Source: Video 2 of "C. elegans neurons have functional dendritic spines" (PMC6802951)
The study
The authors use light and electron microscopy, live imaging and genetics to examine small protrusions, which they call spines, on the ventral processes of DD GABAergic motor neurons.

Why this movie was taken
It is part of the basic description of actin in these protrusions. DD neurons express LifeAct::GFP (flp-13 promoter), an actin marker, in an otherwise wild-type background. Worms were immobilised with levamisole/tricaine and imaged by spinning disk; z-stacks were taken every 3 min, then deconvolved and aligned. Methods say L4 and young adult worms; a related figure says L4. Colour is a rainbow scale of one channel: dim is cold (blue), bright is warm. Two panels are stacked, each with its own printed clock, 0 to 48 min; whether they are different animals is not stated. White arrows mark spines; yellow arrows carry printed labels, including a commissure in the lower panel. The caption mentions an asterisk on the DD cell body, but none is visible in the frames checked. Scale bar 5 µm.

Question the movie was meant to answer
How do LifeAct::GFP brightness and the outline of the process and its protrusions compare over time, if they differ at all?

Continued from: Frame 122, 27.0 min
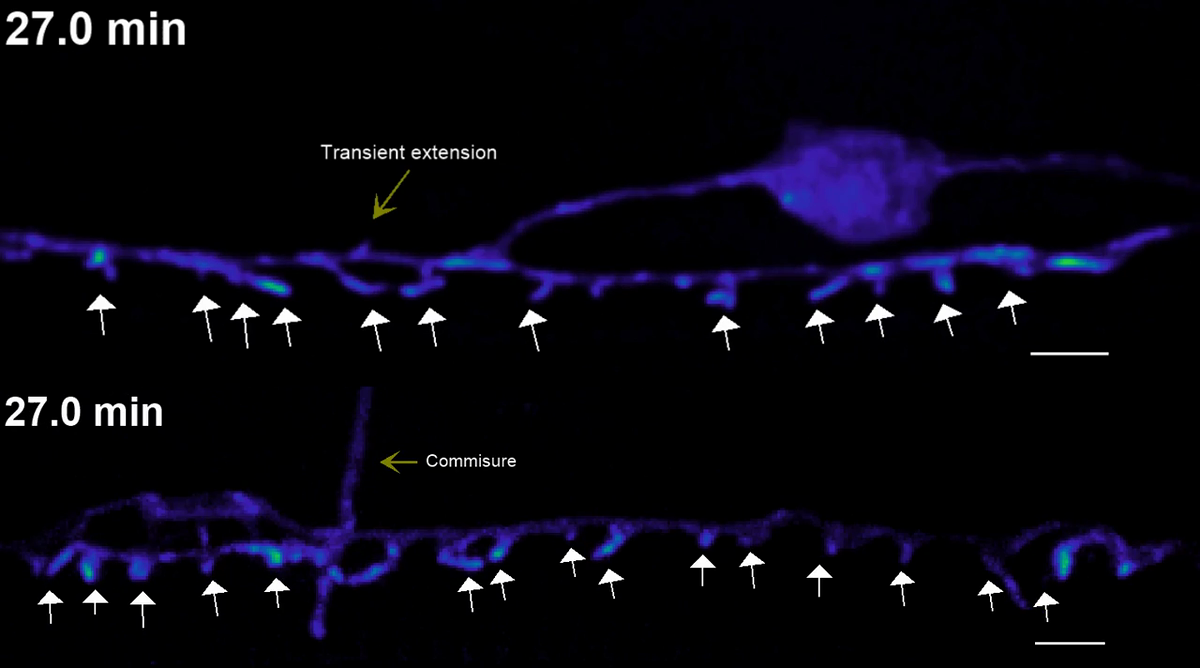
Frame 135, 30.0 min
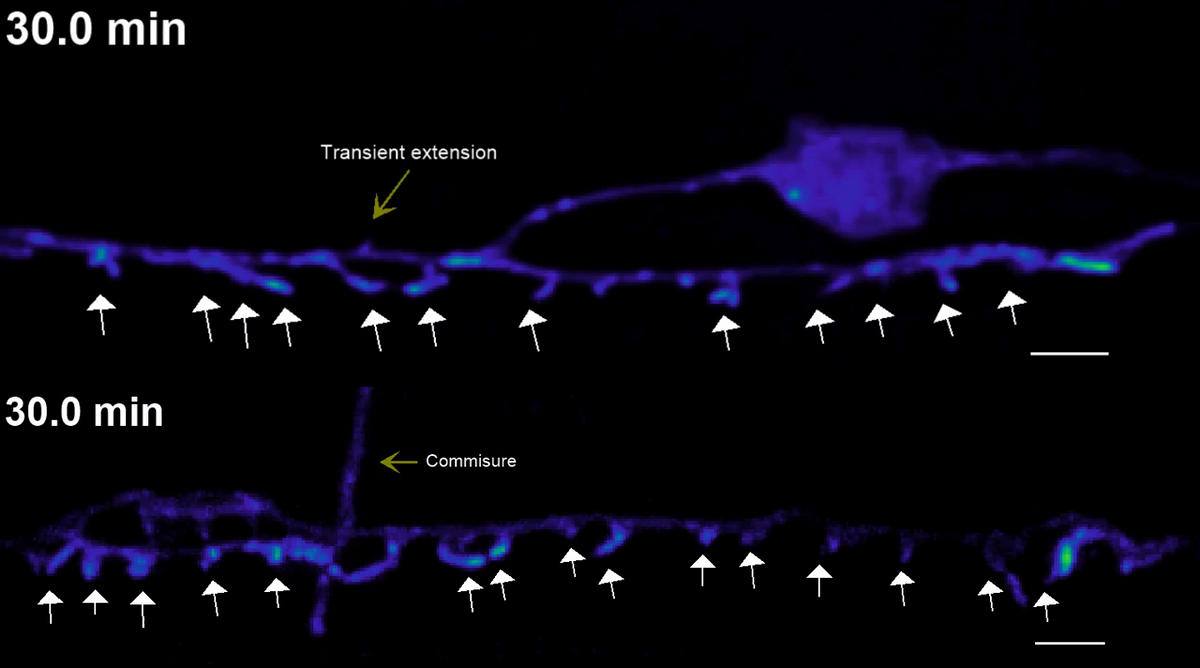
The upper DD neuron loses actin from a cluster of neighbouring spines and their shaft, and here outline partly follows. The slanted spine after the forked one loses nearly all signal from its outer half, so it appears about 1 µm shorter, and the stub beside it nearly disappears although the shaft focus at its base remains. Filaments probably disassembled, with partial retraction or thinning. Because the adjoining shaft fades as well, a local focus shift could contribute, and a very thin tip or stub could simply fall below detection. The next spine dims too but keeps its shape. The forked spine changes little, and the intense patch beyond the last marked spine stays strong, so the loss is regional. The transient extension remains a low bump.

In the lower neuron, LifeAct gathers where the fourth spine meets the shaft and in the pair beyond the commissure, while the second spine and the commissural loop dim, with similar outlines. At the far end, the curved process strengthens its first focus while its second weakens.

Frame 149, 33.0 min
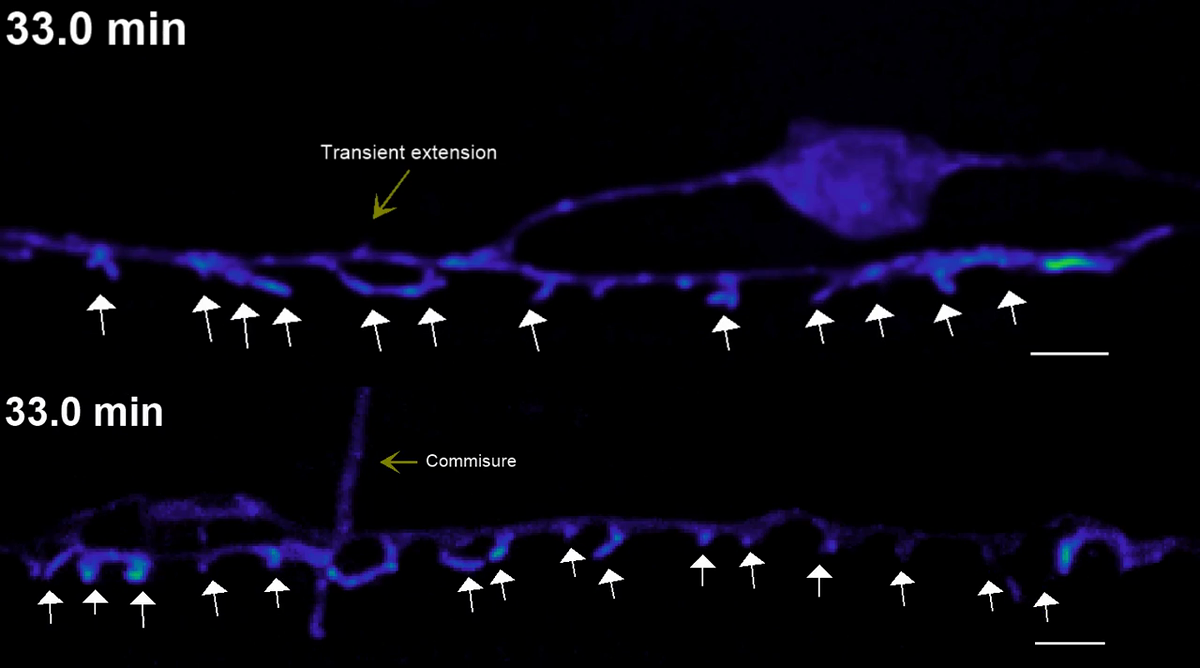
Two neighbouring spines of the upper DD neuron, opposite the transient extension, now appear to meet. Their tips were separated by a gap at 30 min, and LifeAct now runs between them as a continuous arch, as it did at the start. Tip elongation is probable, because neither spine brightens strongly, but overlap below the resolution limit or actin entering an unseen thin link would look the same; fusion cannot be inferred. The transient extension stays a low bump.

Actin also moves within stable shapes. The slanted spine before this pair dims at its tip as signal rises near its base. Past the forked spine, the slanted spine that had looked shortened is visible to its former tip again, so its loss at 30 min was either very brief withdrawal or, more simply, a tip too poor in actin to see.

In the lower neuron, the second and third spines and the shaft between them gain LifeAct together, suggesting local assembly spanning both. The fourth spine loses its focus and looks thinner, and the curved far process and the long spine beside it weaken, so bleaching or focus may contribute to those losses.

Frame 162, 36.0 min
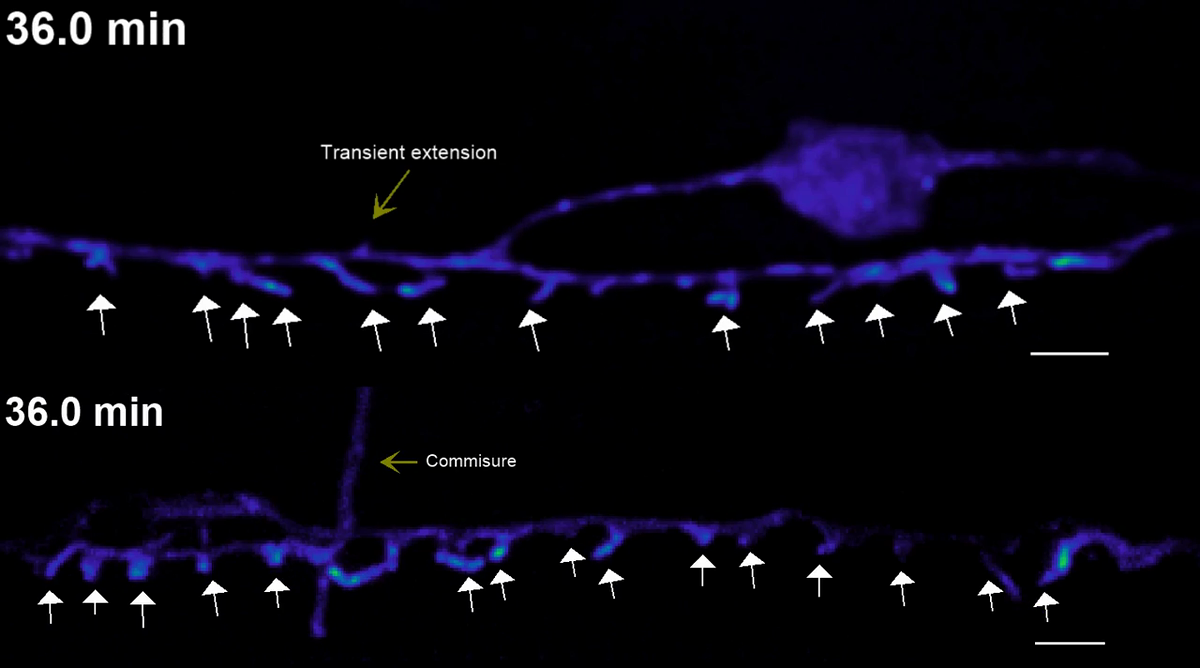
The two neighbouring spines opposite the upper neuron's transient extension separate again: the arch between them breaks, while LifeAct rises at the base of the first and in the outer part of the second. Their apparent contact was therefore brief or an overlap, which argues against fusion. Actin probably withdrew from a thin link or the tips retracted slightly.

The shaft between the forked spine and the next marked one, almost dark three minutes ago, fills with a stretch of LifeAct, so actin can appear quickly in the shaft itself, by local assembly or by moving in. At the last marked site, a short, dim side branch runs alongside the shaft. Outgrowth is possible, as is a thin existing spine becoming resolved beside the shaft. Its neighbour concentrates actin at its tip with little lengthening, while the intense shaft patch shrinks and dims. The forked spine again enriches its foot within the same outline.

In the lower neuron, the second and third spines and the shaft between them lose their shared enrichment but keep their shapes, while the commissural loop brightens. At the far end, the curved process extends a tapered tail of about 1.5 µm and the long spine beside it becomes a continuous line; growth or improved focus could explain both.

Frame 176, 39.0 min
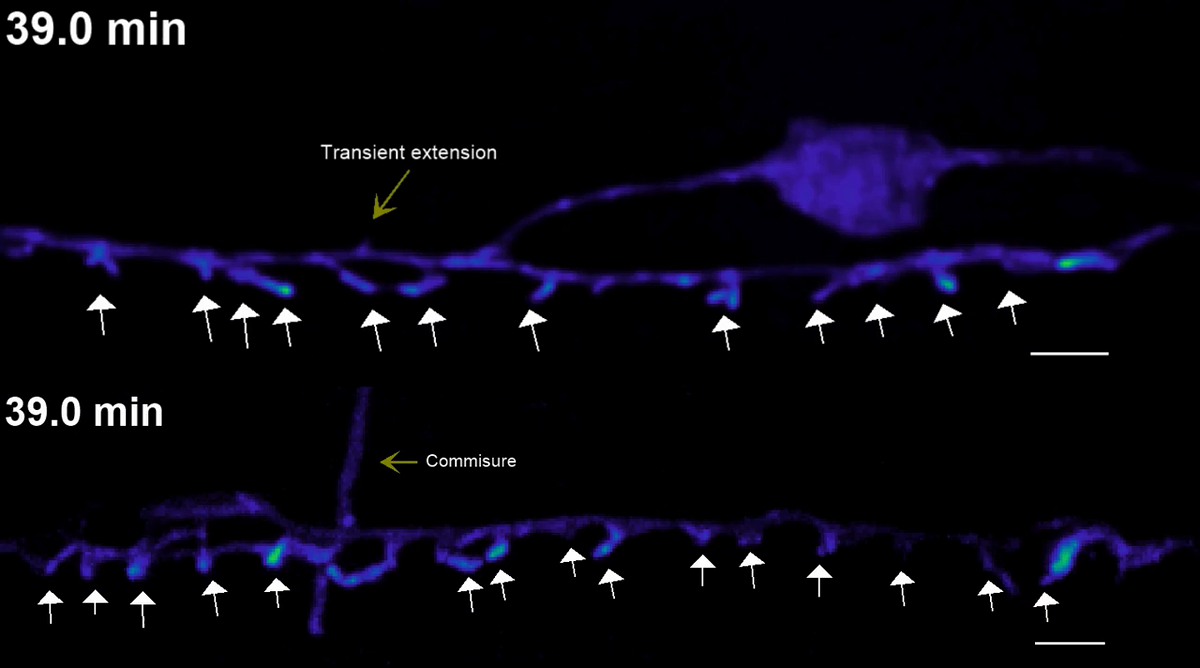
The upper DD neuron clears actin from its shaft while concentrating it in particular spines. Between the forked spine and the next marked one, a LifeAct patch disappears, leaving a thin, dim, continuous shaft, so its filaments probably disassembled or moved without the process breaking. The second-to-last marked spine dims at its neck but keeps a compact tip focus, and the slanted spine before the transient extension brightens at its tip. Neither lengthens clearly. The side branch at the last marked site is no longer separate from the shaft, so it either retracted or lay back against it, which makes lasting outgrowth unlikely.

In the lower neuron, the fifth spine brightens strongly within a similar outline, while the curved far process looks broader and holds more LifeAct overall at a similar peak; added actin could itself make it appear wider. The commissural loop dims, and the long far spine fades and looks slightly shorter, so its recovery was not sustained, although focus may contribute.

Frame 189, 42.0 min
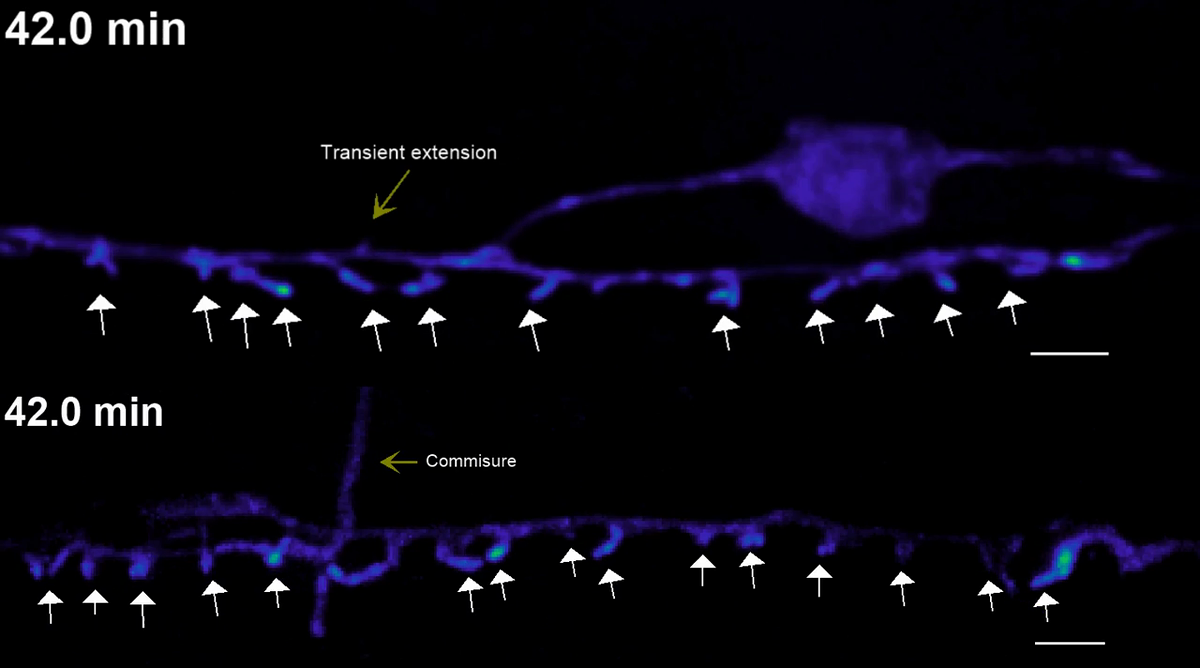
The upper DD neuron moves actin outward in one spine while its neighbour loses actin. The slanted spine just past the forked one gains LifeAct and looks fuller in its outer half, while its neck thins almost to a gap. Filaments probably accumulate near the tip, leaving an actin-poor neck. Meanwhile, the second-to-last marked spine loses its strong tip focus but stays about as long, so three minutes of enrichment produced no lasting growth. The intense shaft patch condenses to a small focus, and a short lobe beside it is again partly distinct from the shaft, favouring an existing branch that shifts in and out of resolution.

In the lower neuron, the fifth spine dims without retracting, while one spine beyond the commissure gains LifeAct in place. The curved far process reaches nearly 1 µm further with a fuller outer end while its peak stays level, so outline can advance without a matching rise in peak signal. Reorientation could also lengthen it. The transient extension stays a low bump.

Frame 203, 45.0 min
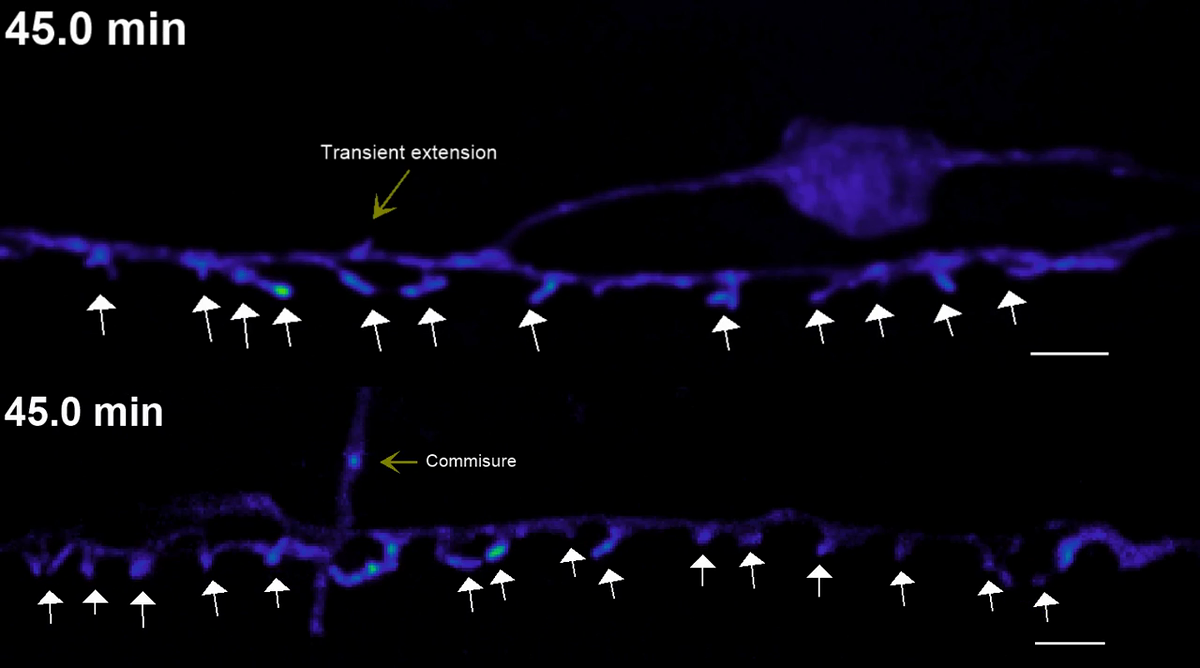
The upper DD neuron starts to rebuild the transient extension. The low bump becomes a short, slanted projection with a broader base and more LifeAct, so outline and actin now rise together, unlike the first outgrowth. New polymerisation at the old site is probable, though one frame cannot show whether it will last. The slanted spine past the forked one loses its outer actin but can still be followed to the shaft through a thin neck, while the last focus of the intense shaft patch disappears.

In the lower neuron, the commissure, previously dim with only weak foci, gains a compact LifeAct focus without obvious branching. This could be a local actin patch or moving probe-rich material. The loop beside it gains two foci within a similar curve. The curved far process instead loses about half its LifeAct and much of its outer part, leaving a faint, isolated tip where its end had been. A tip still near that place suggests that part of the process is present but too poor in actin or too far out of focus to see, although retraction with a detached-looking remnant remains possible; either way, its advance at 42 min was not sustained.

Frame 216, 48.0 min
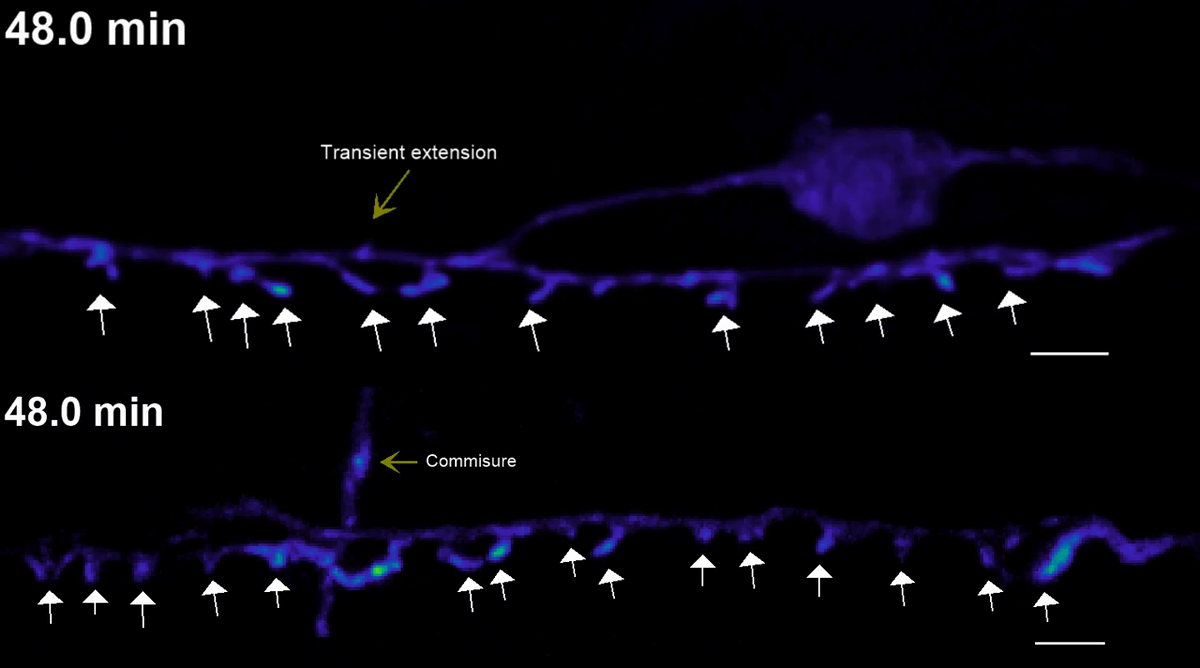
The upper DD neuron withdraws its renewed extension: the slanted projection of 45 min is again a small bump with less LifeAct, so the second outgrowth did not last. Established spines again keep their form as actin changes. The slanted spine before the extension loses some of its tip signal, and the spine past the cell-body neurite dims along its length, yet both stay about as long, while the second-to-last marked spine rebuilds a tip focus.

In the lower neuron, the curved far process again reaches the last marked site, now broad and rich in LifeAct. Such a full return within three minutes favours a process that dimmed or tilted over full retraction and regrowth. The commissural loop gathers its foci into one dominant focus, and the commissure's focus persists but spreads. At the opposite end, the shaft between the first spines and the strand running parallel to it have almost faded out while the spines remain as dim stubs; focus or bleaching there is likelier than loss of the process.

Over 48 minutes, actin enrichment and outline are only loosely coupled: most spines persist through repeated actin gain and loss, as L4 DD spines do over 1–2 h in other work (PMC8827443), whereas a few protrusions extend and withdraw.

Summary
DD motor neurons keep a row of short spines on their ventral process, and the actin inside these spines is continually rearranged. In the upper neuron, the forked spine nearly doubles its LifeAct at 3 min, gives back about half of that gain by 6, gathers it at its foot at 12 and is close to its starting level by 24, yet its tip stays in place to 48 min. Local filament assembly, bundling and disassembly probably drive these changes, while membrane and remaining cytoskeleton hold the shape.

A second behaviour is brief protrusion. From a barely detectable nub, a thin, actin-poor extension rises by 12 min to about 1.4 µm from the shaft midline, gains actin at 18–21, collapses to a bump by 24, and briefly regrows at 45.

A third is apparent loss. A small spine of the upper neuron fades out at 18–24 min and is back at 27, and its slanted neighbour loses its outer 1 µm at 30 and shows it again at 33. In the lower neuron, the long far spine fades by 15 min and is traceable again at 24–30 with its tip near the old position. These were probably actin-poor or out-of-focus stretches more than true retractions. That spine does look shorter by the end, and a thin strand near the commissure fades from 12 min and does not return. Overall signal falls by roughly a quarter to two fifths in the two panels, probably partly from bleaching, but isolated sites still brighten.

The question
Brightness and outline do differ: they are only loosely coupled. Most spines gain and lose LifeAct within nearly fixed outlines, as the forked spine shows. The transient extension shows both relations: outline appears first with little LifeAct (12–15 min), brightness rises later (18–21), and both fall together (24) and then rise and fall together (45–48).

The paper's matching movie of cytosolic mCherry supports an actin cause. There, spine brightness typically changes by about 3% between time points, against about 13% for LifeAct here, judged from the display scales over 30 min and in different neurons. A transient extension appears there too, so such outgrowth is not peculiar to LifeAct-expressing neurons.

The answer stays partial. No independent membrane marker defines the outline in this neuron, so faint LifeAct can hide thin necks or tips, and focus, bleaching and three-minute sampling limit claims about order.

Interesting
1. A reused protrusion site. The upper neuron extends twice from one place (12–21 and 45 min), starting from a faint nub and leaving a bump between. A lasting actin nucleation or adhesion site could do this. The recurrence is fairly sure, the cause is not. Test with a membrane marker, faster imaging and tagged actin nucleators.

2. Neighbouring spines that repeatedly seem to meet. The pair opposite the extension forms an arch at 0 min, begins to part at 3, is clearly separate at 12–30, joins at 33 and parts by 36. This could be tip contact, a thin link or overlap; confidence in true contact is low. Test with two-colour membrane and actin super-resolution imaging, or correlative electron microscopy.

3. Actin foci outside spines. A shaft patch beyond the last marked upper spine condenses around 21 min and is nearly gone by 48, a shaft stretch beside the forked spine lights up only at 36, and the lower commissure gains a focus at 45–48. They could be local assembly sites or moving material; in fly dendrites, actin "blobs" travel at about 1 µm/min and stall where branches then form (PMC6168249). The foci are clear, their identity unknown, and no branch followed here. Test by photobleaching, faster imaging, and co-imaging presynaptic, organelle and membrane markers.

